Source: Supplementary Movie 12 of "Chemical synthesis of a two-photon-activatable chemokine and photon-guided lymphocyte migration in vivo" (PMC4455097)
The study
The authors chemically synthesise a caged form of the human chemokine CCL5 (hCCL5), made to be inactive until two-photon light removes its caging groups, and test how T cells behave when it is uncaged at chosen places, in culture and in living mice.

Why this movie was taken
It tests local uncaging in a living mouse. Green cells are transferred, activated CD8+ T cells expressing GFP, imaged with a 920-nm laser. A second, 720-nm laser scans the area inside the red circle ("uncage region") through the optical sections. Left panel: caged hCCL5; right panel: control. The circle is absent in the first frame and present in the last; uncaging runs in sync with imaging once started. By caption and file order the tissue is lymph node, but the two-panel layout also resembles the ear-skin experiment, where the control was PBS; the control here is not described. Clock 00:00 to 48:44 (read as min:s), 98 frames, about 30 s apart. Scale bar 50 µm.

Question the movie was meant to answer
How do the T cells move and where are they located before and during uncaging, with caged chemokine compared with control?

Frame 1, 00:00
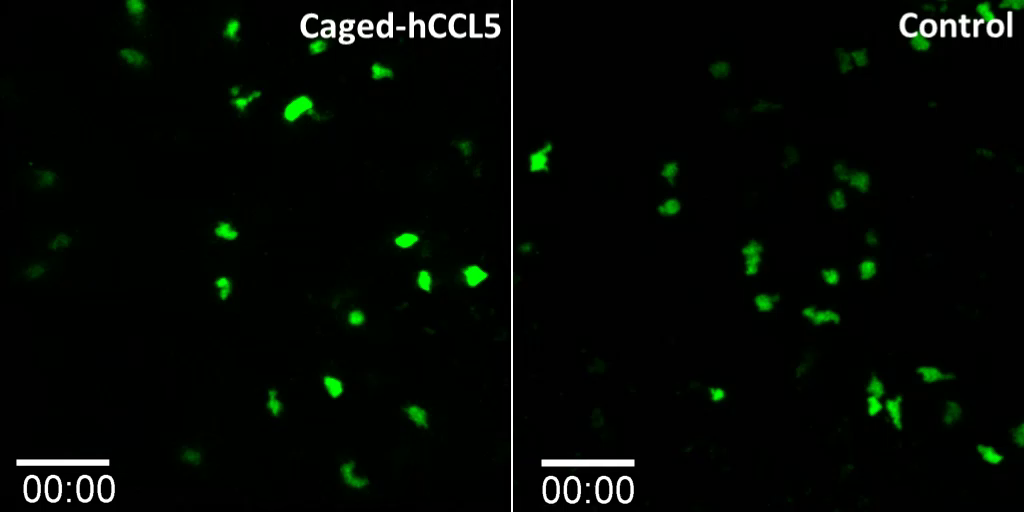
The GFP-labelled cells are activated CD8+ T cells transferred into a living mouse, moving through tissue whose host lymphocytes, stroma and matrix are unlabelled and so appear dark. From other work, T cells crawl by pushing actin-rich protrusions forward and contracting the rear with myosin. In lymph node they follow the stromal network in a largely random walk, and a chemokine gradient can bias that walk. Activated CD8+ cells typically express CCR5, a G-protein-coupled receptor for CCL5 that polarises actin toward the ligand source. The caging groups should keep hCCL5 inactive until two-photon light removes them, so the experiment asks whether a local source, created inside intact tissue, can recruit these cells or change their movement.

This is the baseline: no uncage region is marked, so the cells should be responding only to the tissue's own cues. Roughly twenty cells are scattered on each side, singly or in small groups, with no shared focus. Many are elongated, lobed or drawn into narrow extensions, as expected of crawling cells, while a few are compact and rounded, perhaps pausing or seen end-on. Dimmer cells probably lie deeper or express less GFP. One frame cannot show speed or direction, and the uneven starting distributions, with control cells sparser on one side, must be considered in later comparisons.

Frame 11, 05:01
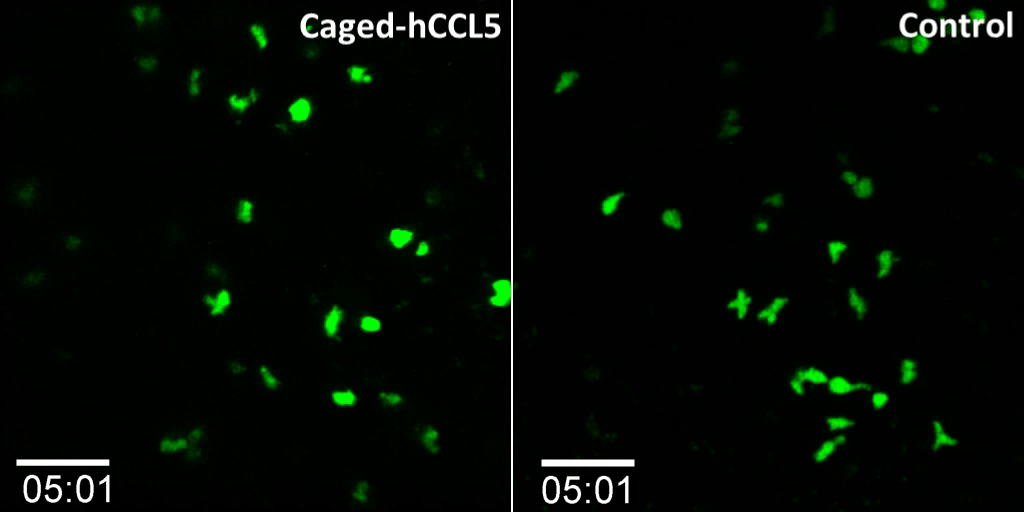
The T cells on both sides are crawling without a marked uncage region, so this is still baseline motility. Control cells travel in different directions. Of two neighbours, one moves about 35 µm away while the other hardly shifts, which argues against whole-tissue drift. A bright cell near the edge climbs about 45 µm, roughly 9 µm/min, within the range reported for T cells in lymph node. Crowded control cells touch, then separate and change shape, ending branched or with a trailing tail. This fits protrusions probing gaps in the stroma and rear contraction pulling the body along. The group gains bright cells, some brightening from dim ones, so probably moving up into the imaged depth rather than dividing.

On the caged side, many cells shift only about 5–15 µm; the largest rounds up in place, while another crawls to the field edge. This slower baseline, perhaps from local tissue or cell state, precedes any marked uncaging and should not be credited to released CCL5.

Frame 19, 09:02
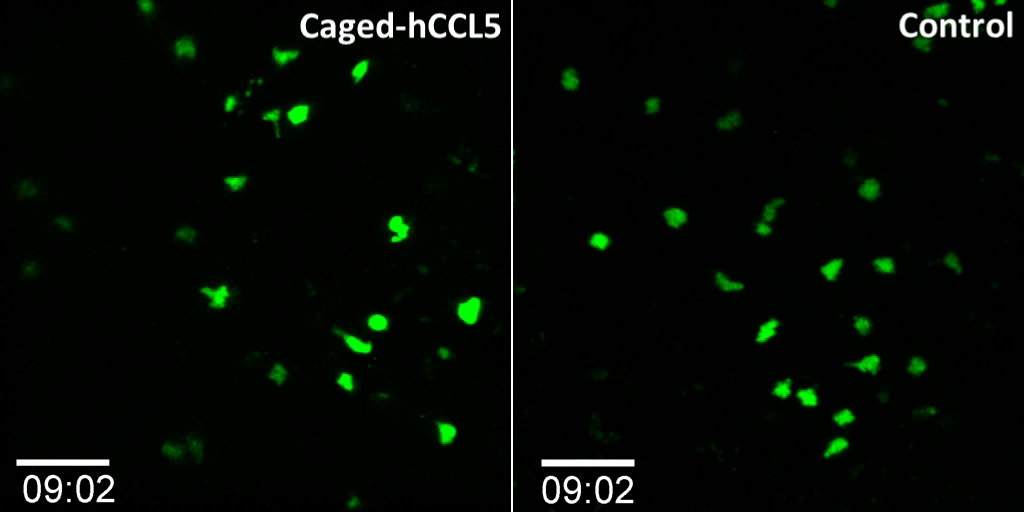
The T cells are still crawling on the tissue's own cues, with no uncage region marked on either side. Caged-side cells show the crawling cycle clearly. The large cell at the field edge pushes a narrow protrusion inward, its body follows leaving a short tail, and it then compacts after advancing about 20 µm in four minutes. A neighbour sends out a thin process, becomes slender and beaded, then gathers into a bulky front with a trailing tail, probably squeezing through a tight gap between unlabelled cells or matrix. The round cell beside it barely moves, so motility varies even within one neighbourhood.

Some control cells advance by about 10–20 µm, and several lose their branches and become compact. A once-branched cell fades as it moves, probably leaving the imaged depth. The balance of the first five minutes has reversed: caged-side cells now average about 4.8 µm/min and control cells about 3.2. Both sides therefore fluctuate around a similar baseline, just over 4 µm/min before any uncaging, and neither is the slower tissue. Neither population shows a shared direction.

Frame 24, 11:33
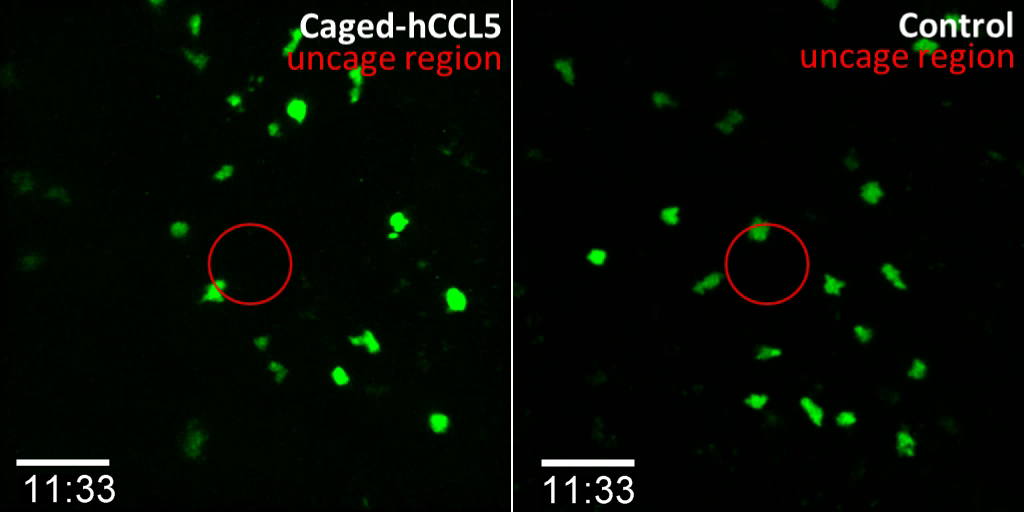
Local photorelease of hCCL5 should now have begun, with the roughly 45-µm uncage region marked from 10:03, but the T cells show no collective turn toward it in the first 90 seconds. A faint haze spreads over the whole caged panel in that same frame and not over the control, so it is unclear whether both tissues receive the same light. On the caged side, the branched cell beside the region pushes a bright lobe across its border, leaving a thin tail outside, then draws back into a compact shape at the edge. It was already leaning that way before the region appeared, so this may be ordinary probing rather than chemotaxis. A cell above the region ends about 8 µm farther away, roughly half of it passive, because the caged tissue itself shifts by about 4 µm. The bright round cell vanished between 09:02 and 09:32 without fading first, so it probably left the imaged depth or burst; uncaging cannot explain its loss.

Control cells behave similarly: one compacts across the region's border while neighbours move away by about 10 µm. Ligand must still spread, probably slowed by binding matrix heparan sulfate, as CCL5 does in other work (PMC11216747), and cells must repolarise, so an early lack of recruitment does not exclude a later response.

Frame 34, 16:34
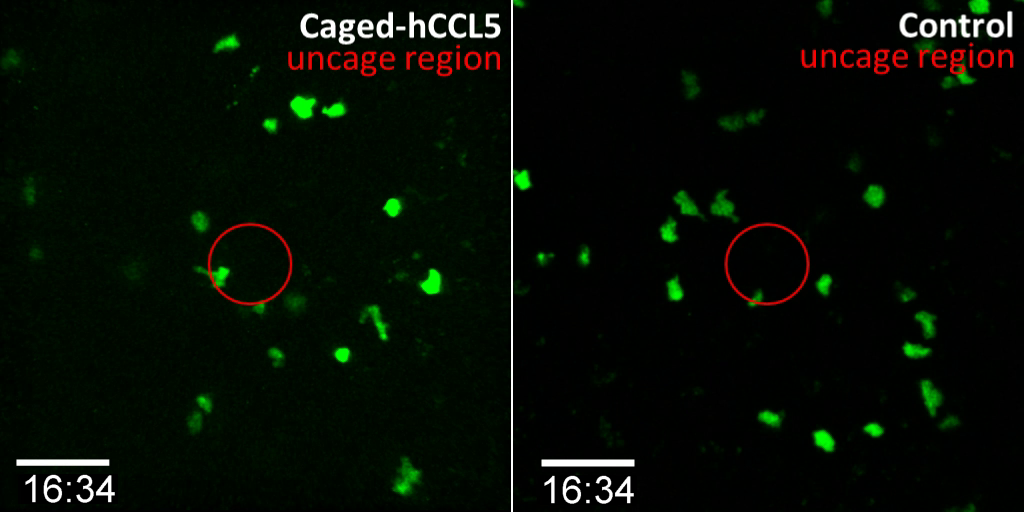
About 6.5 minutes into uncaging, several caged-side T cells near the region have edged closer to it. This is a possible early chemotactic response to released hCCL5, but not yet recruitment, and part of it is passive: the caged tissue shifts back and forth and ends about 4–5 µm on, carrying cells below the region toward it. The branched cell stays astride the border, its brighter body inside while thin processes outside retract and regrow. That could be CCR5-driven polarisation or simply a cell lingering and probing. A dim, slender cell advances about 20 µm to the border, some three-quarters of it by its own crawling. A flank neighbour closes in by about 10 µm, and a bright cell farther out stretches, then compacts about 15 µm nearer. A faint cell also appears beside the region, probably from another depth. Other cells move sideways or hardly at all, and one approaching neighbour fades from view.

The control shows why caution is needed: one cell crawls about 30 µm to the border without evident help, while the former border cell leaves by about 20 µm, beside a newly visible neighbour. Neither centre is occupied, so ordinary motility remains a plausible explanation.

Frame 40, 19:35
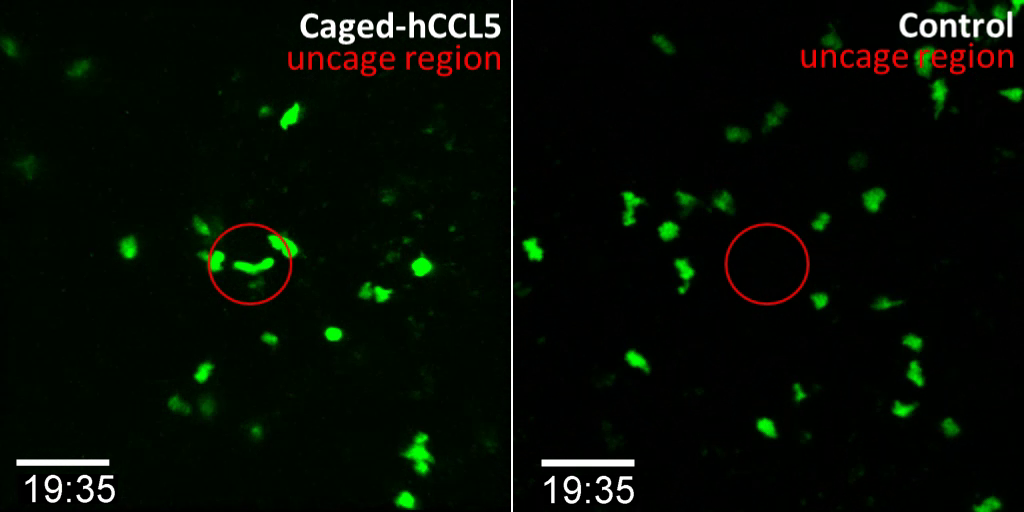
The uncage region now holds T cells on the caged side, the clearest sign so far of recruitment by released hCCL5, about 9.5 minutes into uncaging. The faint cell noted beside the region brightens and moves about 30 µm along its border, some 20 µm of it by active crawling, then pushes a leading lobe inside. Another cell emerges dimly within the region, brightens and stretches into a slender, migratory shape near the centre. It may be the dim cell from the lower border, or one from another depth. Both brightenings suggest entry into the imaged depth. The original border cell stays but loses its outer processes, perhaps holding position where ligand is high.

The tissue itself slides about 10 µm in these three minutes, so the similar shift of several cells below the region is mostly passive. With that drift removed, tracked cells around the region have still moved toward it since 10:03, by about 3.5 µm per four minutes, a small net approach in only eleven cells.

Control cells remain motile, yet their border visitor vanishes within 30 seconds and the region stays empty. The contrast supports CCR5-guided chemotaxis, although two or three cells could still be chance encounters.

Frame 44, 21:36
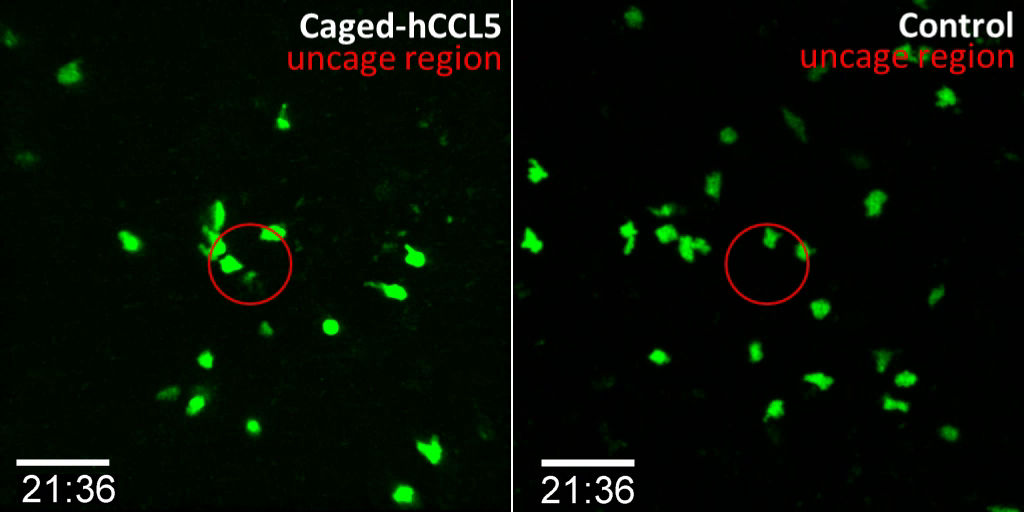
The caged-side T cells are staying at the uncage region, gathering on one flank rather than at its centre. The flank neighbour that had been closing in now reaches the original border cell and touches it by about 20:36, a further arrival at the edge. The slender central cell contracts into a compact body and moves about 13 µm toward this pair, while a dim cell just outside brightens and elongates along the border beside them. The opposite border cell remains astride the edge. Such slowing and clustering would fit CCR5 signalling where ligand is high or uneven, but cell–cell contact or a local stromal niche could also hold these cells. The pull is not general: one cell farther out polarises with its tail toward the region and its body moving away.

The control now weakens the contrast drawn at 19:35, because its region is no longer empty. One cell appears inside and brightens, probably entering from another depth, while a neighbour crawls about 20 µm to the border at roughly 10 µm/min. Entry alone is therefore weak evidence for chemotaxis; how long cells stay, and whether they accumulate, will be more telling.

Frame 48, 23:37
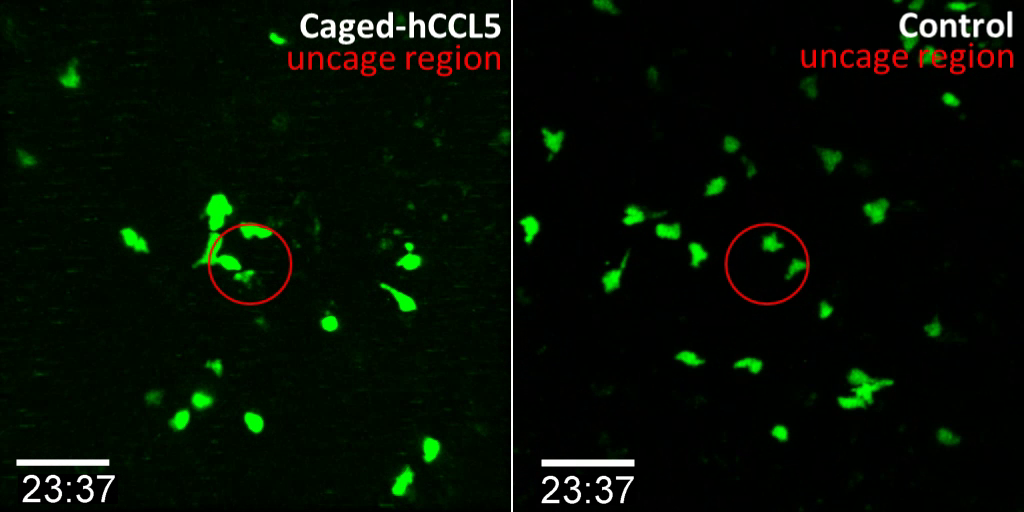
The caged-side T cells are being retained at the uncage region about 13.5 minutes into photorelease. The compact cell inside barely shifts, while its border neighbour stretches thin along the edge with a tail outside. The cell just beyond becomes bulky and bright, and the opposite border cell flattens and slides about 10 µm toward this group. A dim cell inside becomes clearer, but the whole caged panel brightens at the same time, so this need not be a new arrival. The cells reshape without leaving, which fits CCR5 signalling keeping them active near the ligand. The effect still looks local: farther cells show no shared approach, and one lower cell moves about 10 µm away.

The control region keeps its two cells as well: one stays and the border cell crawls about 9 µm inside, so two minutes of residence is not specific to CCL5. Elsewhere, control cells converge into a touching clump, one travelling about 20 µm, showing that T cells can cluster without a marked source. The caged side's advantage is therefore modest: four or five cells against two.

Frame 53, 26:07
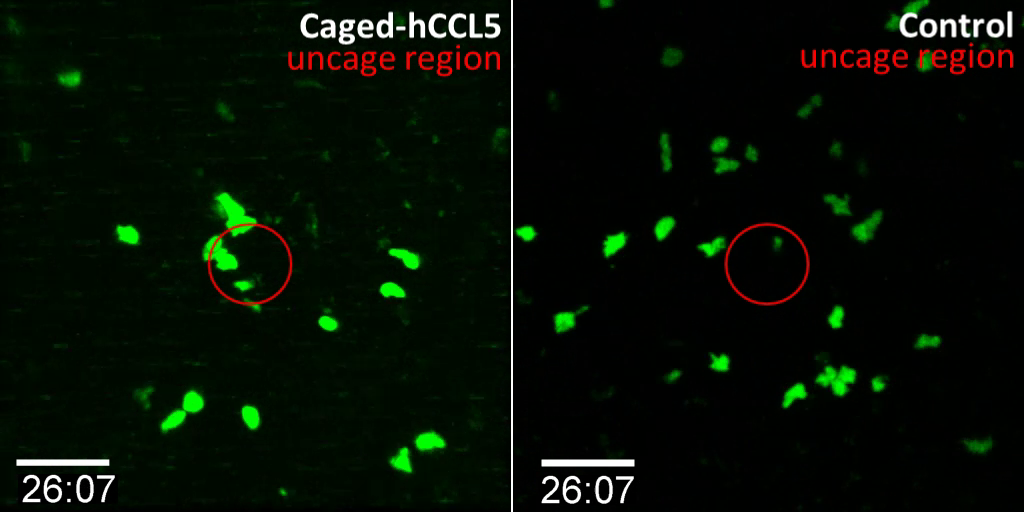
The caged-side T cells are holding at the uncage region and packing more tightly about 16 minutes into photorelease. The bulky cell outside stretches toward the border until it touches the flattened border cell, while the thin flank cell retracts its tail and rounds up against the cell inside. A faint cell below also advances about 9 µm to the edge. This fits CCR5-guided polarisation toward released hCCL5, with contact possibly reinforcing retention.

The control region instead loses its cells: one dims away at the border by 25:37, and the other fades almost completely by 26:07, both probably leaving the imaged depth. Residence therefore now favours the caged side. However, caged-side cells have slowed across the whole field, from about 4.4 µm/min before uncaging to about 2.7, including cells over 80 µm from the region, while control cells have quickened from about 4.2 to about 6. A slowdown this broad could come from ligand spreading widely, from the tissue's condition or from the light, and it would lengthen residence by itself. One control cell separates from a neighbour and travels about 30 µm in 90 seconds, while the remote clump partly separates and regroups, so clustering alone still does not require CCL5.

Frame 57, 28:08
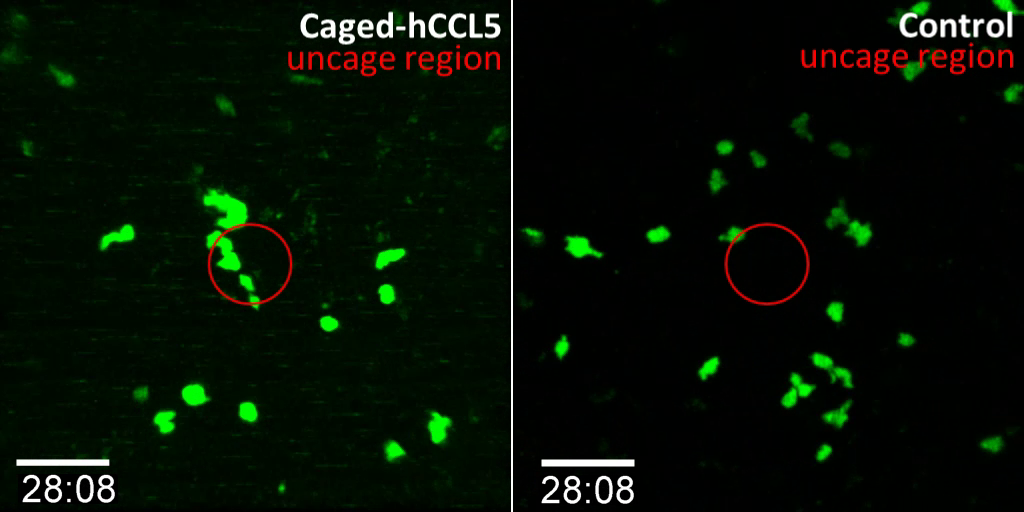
The caged-side T cells remain at the uncage region about 18 minutes into photorelease, but they are no longer tightening around it. The flank cell stretches along the border toward the upper pair, while the inner cell extends toward the small lower cell, now clearer, so they form a loose chain rather than filling the centre. The upper pair pushes a thick lobe away from the region. Continued protrusion fits cells kept active near ligand, but outward lobes suggest no steep gradient focused on the centre, or perhaps receptor desensitisation. Contact or a shared stromal path could also align them. Farther cells mostly shift under 10 µm without a common direction.

In the control, the faint inner cell is gone by 26:37; a neighbour crawls about 12 µm to the border, becoming slender and dim. Another sends out a new lobe, turns and travels about 18 µm away, and the remote clump opens up as its cells spread apart. Retention still favours the caged side, with its lower motility a remaining confounder.

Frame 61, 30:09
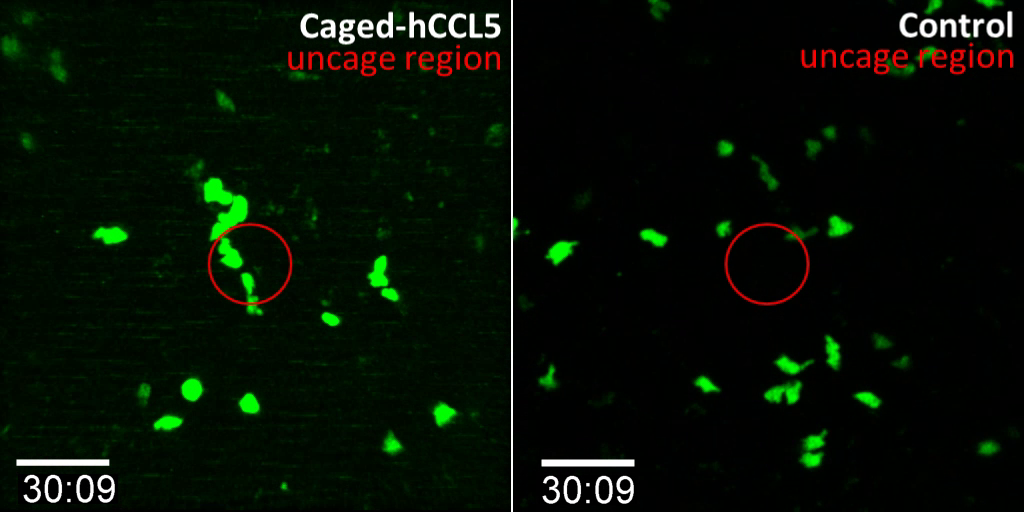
The caged-side T cells remain in a chain along one flank of the uncage region about 20 minutes into photorelease, still changing shape but recruiting no clear newcomer. The upper pair partly reverses its outward push: one cell keeps a rounded lobe outside, while its partner stretches down the border until it touches the flank cell. The inner cells shift only a few micrometres. This fits local retention, with CCR5 signalling or cell–cell adhesion as possible causes, but the empty far half still argues against a strong pull to the centre. Two cells well outside also come into contact, one moving about 9 µm, so contacts here do not require the region.

In the control, a dim cell separates from its bright neighbour and crawls about 20 µm to the border, trailing a thin tail, then fades, probably by changing depth. The earlier border cell draws back and compacts, and other cells travel about 20 µm. Visits occur on both sides, but lasting residence still favours the less motile caged-side cells.

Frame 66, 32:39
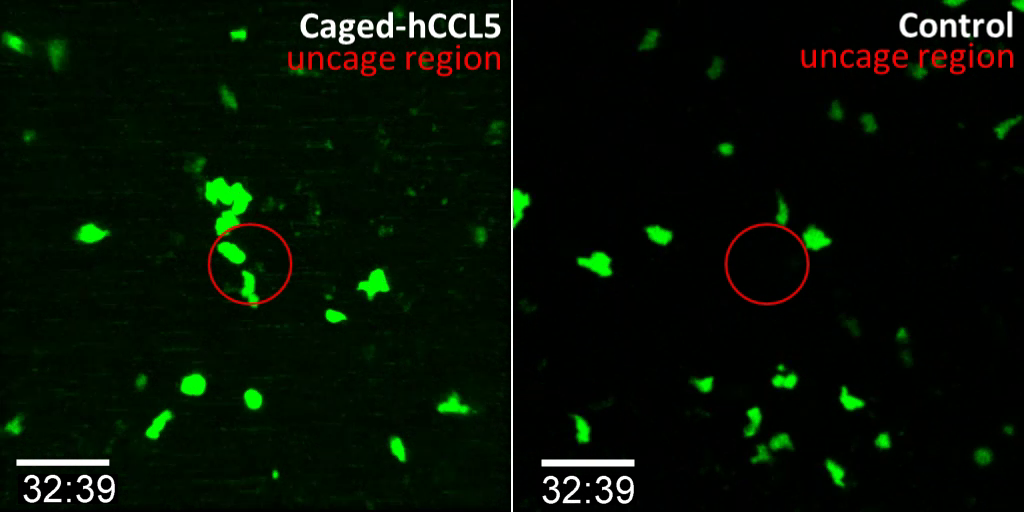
The caged-side T cells still hold their chain at the uncage region after about 22 minutes of photorelease, but it loosens at the border. The upper pair draws its lower extension back and bunches just outside, while the flank cell compacts inside, leaving a gap between them. The two lower cells close up almost end to end. Continued residence fits CCR5-driven retention or adhesion, though this withdrawal argues against a steadily strengthening pull. Nor is there new recruitment: a cell on one flank crawls about 9 µm away, trailing a tail toward the region, while the touching pair on the other flank presses into one lobed mass.

Control cells actually make the clearer approaches: one travels about 20 µm and turns slender at the border, a second advances about 15 µm to touch it, and a third moves about 20 µm nearer. Others fade or disperse below. Directed-looking approach is therefore common in ordinary motility. What now separates the sides is persistence at the region and speed: caged-side cells crawl at about 2 µm/min across the field, control cells at about 6.5, so persistence is expected even without a local hold.

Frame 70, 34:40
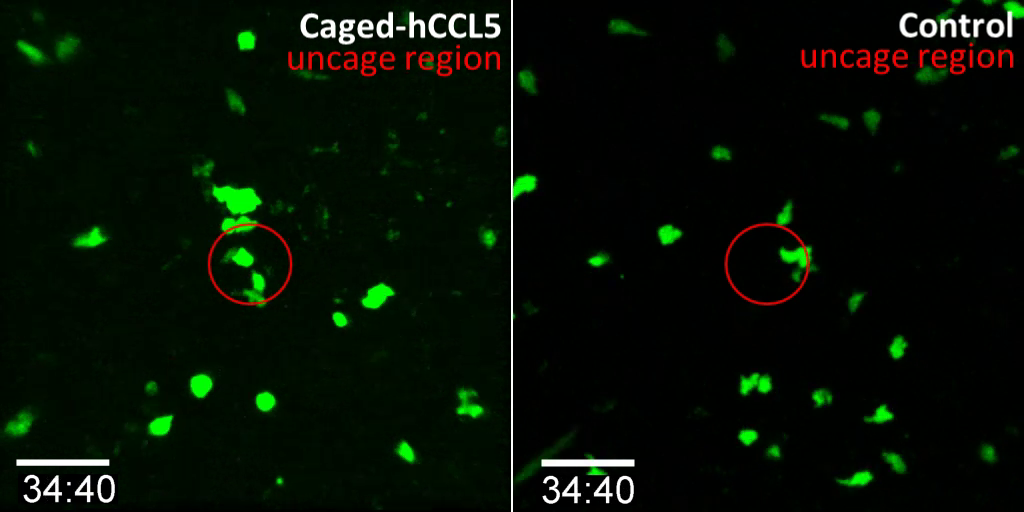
The caged-side T cells remain in their chain at the uncage region about 24.5 minutes into photorelease, with no newcomer. The inner cells still reshape, and the cell just outside flattens along the border. Their roughly 5-µm shifts match those of many distant cells and a tiny bright speck, so slight tissue drift probably explains much of the chain's displacement. Relative to the tissue, these cells are nearly stationary, which fits CCR5-supported retention or adhesion. Distant cells also barely crawl, and the branched neighbour loses its processes and compacts without approaching.

The control region is entered again: its bright border cell crawls about 15 µm inward and becomes crescent-shaped inside. A dim extension or second cell appears ahead of it within 30 seconds and later looks like a separate body, while the slender border cell stays put. Below, a two-lobed group stretches and shifts about 15 µm sideways as a neighbour fades. Local entry therefore needs no released CCL5; if these visitors stay, the caged side's persistence advantage will shrink further.

